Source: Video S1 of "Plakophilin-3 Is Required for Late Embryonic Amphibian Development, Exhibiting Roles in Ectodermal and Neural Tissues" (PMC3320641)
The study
Plakophilin-3 (Pkp3) is a catenin-related protein of desmosomes, the junctions that strengthen mechanically stressed tissues such as skin and heart. The authors lower Pkp3 in frog embryos by injecting antisense morpholinos that block its translation, and examine the embryos as they develop to tadpoles.

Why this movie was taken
The heart is a tissue that depends on desmosomes, so the authors briefly surveyed it in live tadpoles. This is the negative control: a tadpole injected at the one-cell stage with 40 ng of a standard control morpholino (SC MO), which does not target Pkp3. It is the comparison for a second movie of a Pkp3-morpholino tadpole. Single panel, live greyscale imaging; no fluorescent marker is mentioned. The printed label reads "SC MO 50X"; the first frame is black with only this label. The exact stage, frame interval and scale bar are not given.

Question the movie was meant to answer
What do the size and the beating of the heart look like in a living control tadpole?

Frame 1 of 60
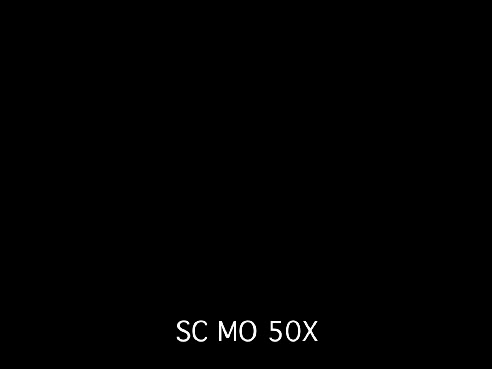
The system is the heart of a living Xenopus tadpole. At tadpole stages the frog heart is known to be a looped muscular tube that is dividing into atria, a single ventricle and an outflow tract, lying ventrally behind the head under skin thin enough to see through. Pacemaker cells near the inflow end start each beat. The action potential passes from cardiomyocyte to cardiomyocyte through gap junctions, calcium enters and is released inside each cell, and the sarcomeres shorten, so the atria and then the ventricle push blood forward. Every contraction pulls on the contacts between cells. Desmosomes resist that pull by tying the intermediate filaments of neighbouring cells together through cadherins, plakoglobin, plakophilins and desmoplakin, which is why a loss of Pkp3 might weaken the heart or alter its size or rhythm.

This tadpole received a standard control morpholino, so its Pkp3 translation should be intact, and its heart sets the baseline for size and beating while accounting for injection and general morpholino load. The heart's state cannot be read yet, because the opening frame carries only the "SC MO 50X" label and no tissue. With no frame interval or scale bar given, later frames can show the form and repetition of beats, but not an absolute rate or size.

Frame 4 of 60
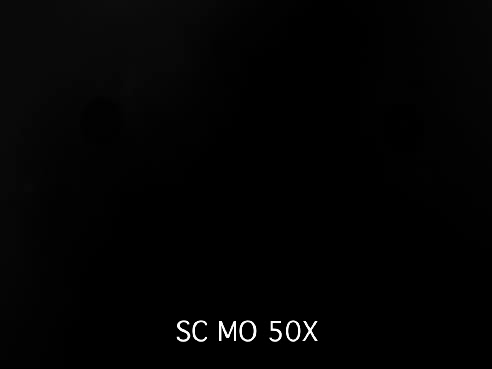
The heart's activity still cannot be read: the tadpole is only beginning to emerge from the title card as the picture fades in, so the brightening is not a change in the tissue. Two faint dark, rounded patches now lie on either side of a darker middle region. They are probably the paired eyes, whose pigmented retinal epithelium absorbs light strongly, which would suggest a head seen roughly face-on or from below. At this contrast, though, they could be other pigmented or shadowed structures.

If they are the eyes, the heart should lie on the midline behind them, beneath the throat, where the ventral skin is known to be thin. No chamber wall, blood or contraction can be made out there yet, so neither heart size nor beating can be judged in this control animal.

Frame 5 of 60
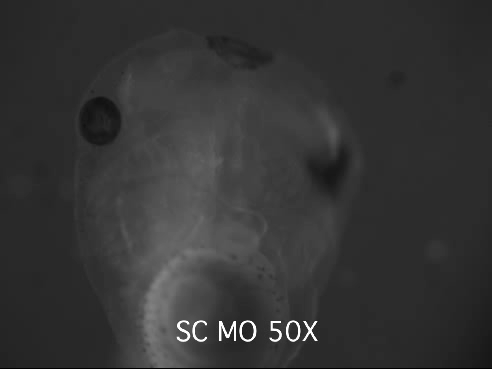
The heart of this control tadpole can now be located, and it has formed a distinct rounded compartment on the ventral side, between the throat and the large round belly that holds the gut. A thin, curved outline bulges forward just ahead of the belly, with a paler rounded mass inside it. This is probably the ventricle or outflow region within the pericardial cavity, though the curved line could be either the heart wall or the pericardium. The transparent skin lets it be seen without any label.

The dark patch at the front of the head is probably the cement gland, and scattered melanophores lie over the belly. One of the patches noted earlier is indeed an eye; the other does not match the second eye, which lies nearer the heart and is blurred, so the head is probably tilted.

One clear view cannot show whether the heart is filling or contracting, so beating remains unjudged.

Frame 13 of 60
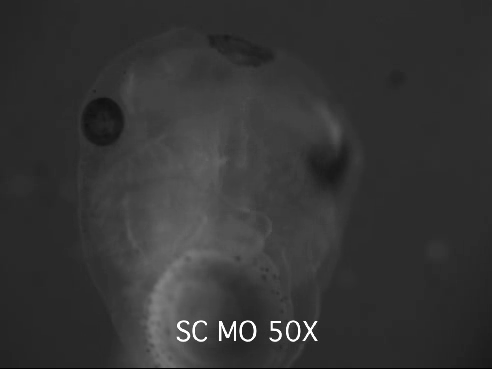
The control heart is beating, and two of its regions take turns. Between throat and belly, a small thin-walled front lobe swells around a dark space, then draws inward and turns pale. As it shrinks, a dark band opens in the broader pale mass behind it, and the band fades when the front lobe swells again. This exchange reverses in every frame from 5 to 13, with four returns to the swollen lobe, the current frame being one of them. The head and belly drift slightly, but the tissue beside the heart shows no such alternation.

Such reversal fits cardiomyocytes shortening together and then relaxing, so that one chamber empties while its neighbour fills. The dark areas are probably blood-filled lumens. In Xenopus the atrial wall is thinner than the ventral ventricular wall (PMC2786259), so the front lobe may be an atrium beside the ventricle. It could also be the outflow tract, and no flow direction is visible.

The even alternation suggests a steady rhythm of about one beat per two frames. Whole beats could still fall between frames, and with no frame interval there is no absolute rate.

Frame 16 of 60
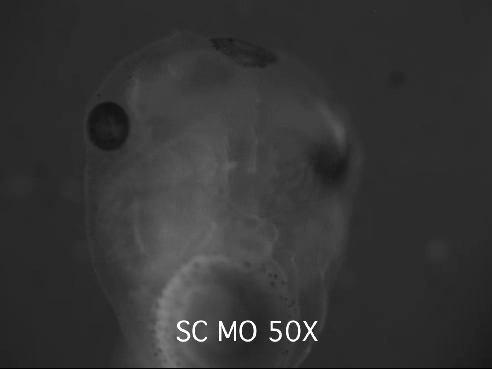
The control heart keeps beating, with the same exchange between its two regions. It starts with the front lobe swollen around its dark space. The lobe then shrinks to a paler, pointed form while the dark band in the rear mass becomes plain, swells again, and is now paler and smaller once more. When the front lobe is full, a clear notch sets it off from the rear mass; when it empties, its outline lies closer to the rear one. The reproducible return to both states strengthens the case for a repeating beat rather than an isolated twitch, and suggests that the wall recoils and refills after each contraction.

The notch probably marks a narrow junction between two neighbouring regions of the looped heart, such as atrium and ventricle, or ventricle and outflow tract. Which state is ventricular systole remains uncertain, and whole beats could still fall between frames.

The tadpole itself shifts slightly: one eye and the belly move backward together while the blurred eye hardly moves, suggesting a small roll or drift. The first contraction comes while the body is nearly still, so this motion cannot explain it.

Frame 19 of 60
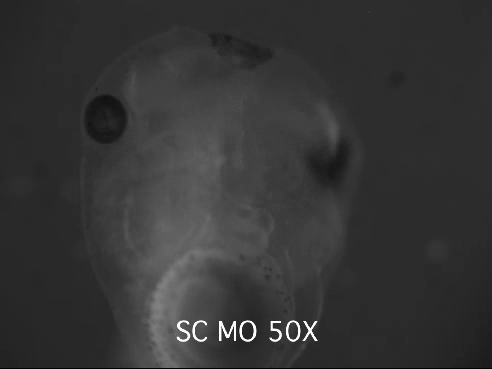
The control heart goes on beating, but its two extremes look less different over this interval. The front lobe swells around a dark space, becomes slightly paler and smaller, and is now dark and rounded again. The rear band barely changes and stays faintly visible throughout. The heart therefore does not pause; the views probably catch it part-way through filling and emptying rather than at the extremes. That would happen if a beat does not last exactly two frames, so that the sampled phase slides slowly from beat to beat.

The tadpole is also drifting and rolling slightly. The sharp eye and belly move forward together while the blurred eye hardly moves, so a small change of viewing angle or focus could also reduce the contrast of the lumens.

The notch between the front lobe and the rear mass is present in all these views, which suggests a real boundary between heart regions, though not which chambers they are.

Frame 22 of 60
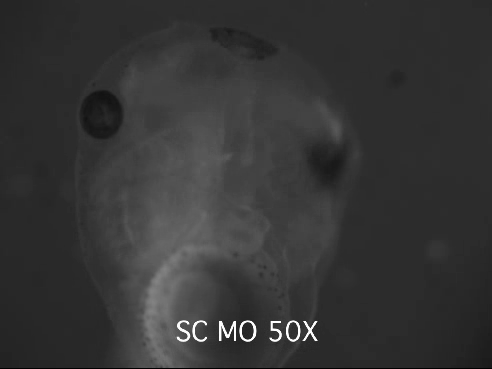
The control heart's beat is again plain, and the change is clearest in the small front lobe. The lobe is rounded behind its thin wall at the start, shrinks to a pointed, paler nub, rounds out again around a dark space, and is now drawn back to the nub. The rear mass keeps its broad form; its dark band fades a little when the front lobe is full and darkens again as the lobe empties. The nub probably marks emptying and the rounded form filling, which would suit a thin-walled chamber such as an atrium, or the outflow tract receiving ventricular blood.

In these few frames the head also rocks: the cement gland looks broader and the midline structures sharper when the lobe is small. Recoil from the beat or a head-muscle movement could cause this. Tilt alone would not readily fill and empty the lobe while giving the neighbouring band the opposite change, so local contraction remains the better reading. A slower forward drift of the body continues underneath.

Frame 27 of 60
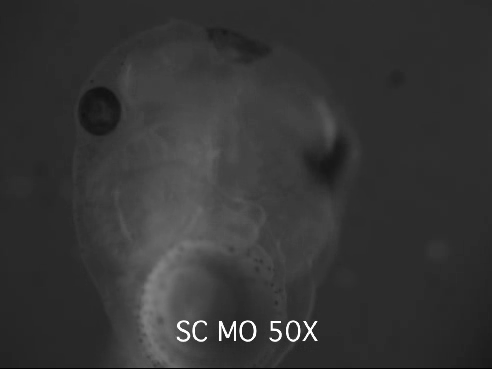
The control heart keeps beating, with the front lobe still changing at every step but through a smaller range. It swells from the pale nub into a large, dark-filled form, becomes paler and smaller, darkens again behind a clear notch, broadens into a paler, smoother outline, and is now moderately filled. The rear band stays at nearly the same contrast from frame 23 onward. This pattern probably means the views are catching middle phases of filling and emptying, when both lumens are partly full, rather than that the contractions are weaker. The dark space in the front lobe is probably its blood-filled lumen, but the frames do not show flow or identify the chamber.

The head's rocking no longer follows the lobe: the cement gland swings to its broad view both when the lobe is small and when it is full. This favours active wall movement over whole-head tilt. The tadpole still drifts slowly forward, and no lasting change in heart size is evident.

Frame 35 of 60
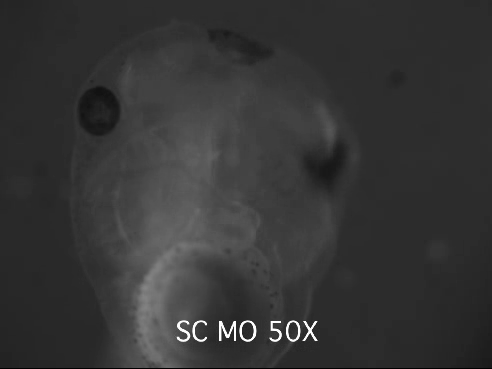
The control heart returns to strong, opposed filling and emptying of its two regions. For the first two or three frames both dark areas stay at middling contrast, as in a transition between phases. From about frame 30 the exchange is clear in every frame: the front lobe swells and darkens while the rear band fades, then flattens and pales while the rear band opens wide. The last three views show it best, with the front lobe emptied, then full, and now flattened again beside a wide dark rear interior. If the dark areas are blood, one chamber empties as the other fills, as expected when contraction travels along the looped tube and valves or narrow junctions keep flow one-way. The pair could be atrium and ventricle or ventricle and outflow tract, and no flow direction is visible.

The swollen lobe now falls on the frames where it was emptied before. This half-beat shift probably means that the beat period differs slightly from two frames, not that a beat was dropped.

The cement gland and blurred eye rock together over the last views while the sharp eye stays still, so a small head movement is present. It does not follow the alternation, and overall heart size shows no lasting change.

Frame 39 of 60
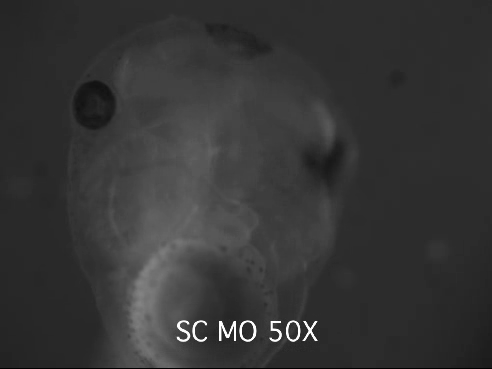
The control heart keeps beating, with its two regions exchanging dark contents twice. From the flattened form the front lobe swells behind its thin wall while the rear lobe's interior fades. It then empties to a paler, smaller form as the rear band reopens, swells again with its dark space at its sharpest, and is now paler and slightly pointed. The opposed changes fit contraction passing between connected chambers, each relaxing and filling as the other shortens.

In the current view the front lobe has paled but the rear band has not reached its usual darkness. This is probably a moment near the hand-over, when adjoining chambers are both part-filled, and it is the kind of view expected if the sampled phase is sliding slowly through the beat.

The sharp eye, cement gland and belly drift forward together while the blurred eye lags, so a slight roll may soften the lumens' contrast. The notch persists and the heart shows no lasting change in size.

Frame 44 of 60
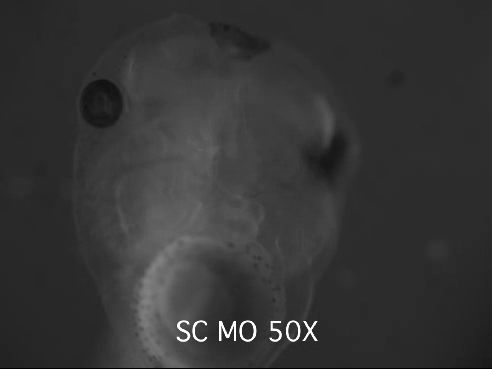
The control heart completes two more beats here, shown best by its rear region. After one view in which the front lobe is still rather pale, the rear lobe pales as the front lobe fills, opens a clear dark band as the front lobe narrows, pales again, and now shows the dark band plainly once more. The front lobe changes in the opposite direction each time, though over a smaller range than before, and ends narrower and more pointed. The rhythm therefore continues without a visible pause. The two pale-lobe views in succession at the start probably mark another half-beat slip in sampling, because the beat and the frame interval do not match exactly.

Posture probably explains part of the front lobe's reduced range. The sharp eye, nearby head edge and belly move toward the blurred eye, which hardly shifts sideways, while the cement gland becomes foreshortened and the throat's midline sharpens. The tadpole is therefore probably rolling slightly, which changes how the thin-walled lobe is seen. The heart shows no clear change in overall size.

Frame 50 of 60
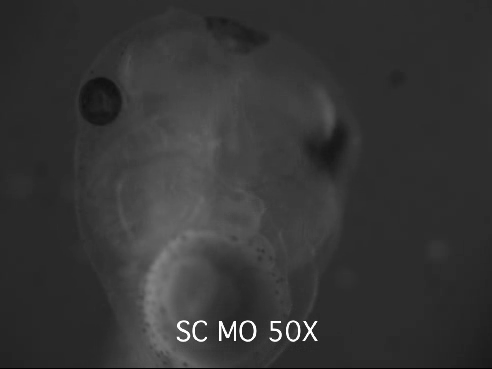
The control heart beats strongly, with three complete fillings and emptyings of the front lobe. The lobe swells from its narrow form around a dark space, then contracts until its interior is almost as pale as the wall. It repeats this twice more and is now drawn back again. The rear band does the opposite each time, opening when the front lobe is small and fading when it is full. The regular return to both extremes fits contraction passing repeatedly between connected chambers, although successive views may come from different beats and show no flow.

The throat's midline softens once, at the first contraction, and then sharpens, so a brief head movement or focus change makes that view less certain. The two later contractions come without it, which supports active wall movement. The belly and blurred eye drift forward faster than the sharp eye, so a slow roll or pitch continues. The heart refills to a similar outline each time, with no lasting change in apparent size.

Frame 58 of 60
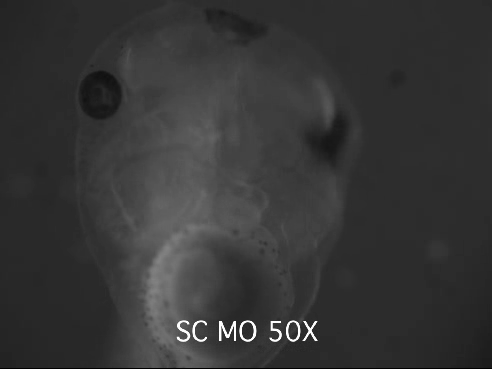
The control heart is still beating as the movie nears its end. The clearest steps come first: the front lobe fills around a dark space, empties as the rear band darkens, fills again with a deep notch, and empties once more. The head hardly moves during the first of these exchanges, so this is local contraction and refilling rather than tilt. After that the opposition weakens. The front lobe's dark space and the rear band are both visible in some views, as expected part-way through the hand-over between chambers, and the lobe is now full again while the rear band has faded. The shift probably reflects another slow slide of the sampled phase, not a missed beat.

The middle of the sequence is less secure. The throat's midline softens and the cement gland changes shape for about three frames around the second emptying, then both recover, so a brief head pitch or focus change may exaggerate that view.

The heart again returns to a familiar outline, with no lasting enlargement, shrinkage or arrest. For the Pkp3 comparison, this control offers a beating heart with two regions that fill in turn.

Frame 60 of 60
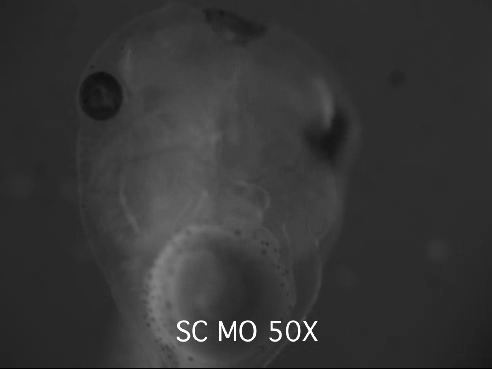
The control heart completes one more emptying and refilling as the movie ends. The front lobe starts rounded and notched around its dark space, then turns paler and smaller while dark bands open in the rear lobe. It finally rounds out again as the rear lobe pales. If the dark areas are blood-filled lumens, this supports the idea that the two regions fill in turn, as expected when contraction passes along a looped tube. Chamber identity and flow remain unresolved.

The eyes and cement gland barely move, so head tilt is an unlikely cause. The belly edge and a curved outline beside the throat shift slowly sideways without reversing with the lobe, probably a slight roll or throat movement.

This control heart therefore keeps reshaping to the end with no lasting change in apparent size. One animal without a time or length scale gives only a limited baseline, and does not itself test Pkp3's role.

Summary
The tadpole heart is a looped muscular tube. In other work, pacemaker cells near its inflow start each beat, gap junctions spread the action potential, and calcium makes the cardiomyocytes shorten, while desmosomes help cells withstand the pull. This control should retain Pkp3.

Times are frame numbers, because no interval is given. Frames 1–4 are the label and fade-in. By frame 5 the heart is visible between throat and belly, and it beats from then to frame 60. A small thin-walled front lobe and a broader rear region with a dark band take turns: when one is dark and probably blood-filled, the other is pale. The exchange reverses in almost every frame. It is strongest around frames 5–15, 33–38 and 45–54. It looks weaker around frames 17–20 and 23–29, probably because middle phases of the beat are sampled, and no pause is seen. The full lobe switches from odd to even frames near 27–29, back near 39–40, and again near 55–57. The head also rocks, and the body drifts and rolls slightly, but the lobes do not follow these movements over the whole movie. The heart shows no lasting enlargement, shrinkage or arrest.

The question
This movie answers the question partly. It shows clearly that the control heart beats repeatedly and rather evenly: about one beat for every two frames, or some 26–29 beats over frames 5–60, unless whole beats fall between frames. Slow, infrequent slips in the alternation fit a fairly steady rhythm. Because each beat is sampled only about twice, small irregularities would be missed, and without the frame interval there is no rate in beats per minute. The visible heart is small, roughly 1.2 times the width of the sharp eye, and keeps a similar overall size. That ratio is approximate, because the heart's edges merge with the throat and belly and the animal is tilted. Absolute size cannot be measured, and chamber identity remains uncertain. One control cannot show what Pkp3 does.

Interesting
1. The two regions fill in opposite phase throughout (for example frames 5–15, 33–38, 45–54). This probably reflects contraction passing between neighbouring chambers. In Xenopus the atrial wall is thinner than the ventral ventricular wall (PMC2786259), so the front lobe may be an atrium, but it could be the outflow tract. Confidence is high for the alternation, low for chamber identity. High-speed imaging with a cardiomyocyte calcium reporter and labelled blood cells would test it.

2. The front lobe lies off the throat's midline, toward the blurred eye (frames 13, 60). This may reflect left-right looping of the heart, but head tilt could produce it. Confidence is low to moderate. Three-dimensional imaging of cardiac muscle in level, stage-matched tadpoles would separate these.

3. The tadpole slips back briefly at frames 14–16, then moves forward by most of an eye's width until about frame 54 and almost stops, while out-of-focus specks stay fixed. Multiciliated skin cells are known to promote locomotion in Xenopus embryos before being lost in older tadpoles (PMC10482390), so this may be ciliary gliding. Stage drift or small muscle movements are alternatives, and the specks may lie in the optics. Confidence is low. Tracking the animal against marks on the dish, with muscle paralysed and cilia intact or removed, would test it.

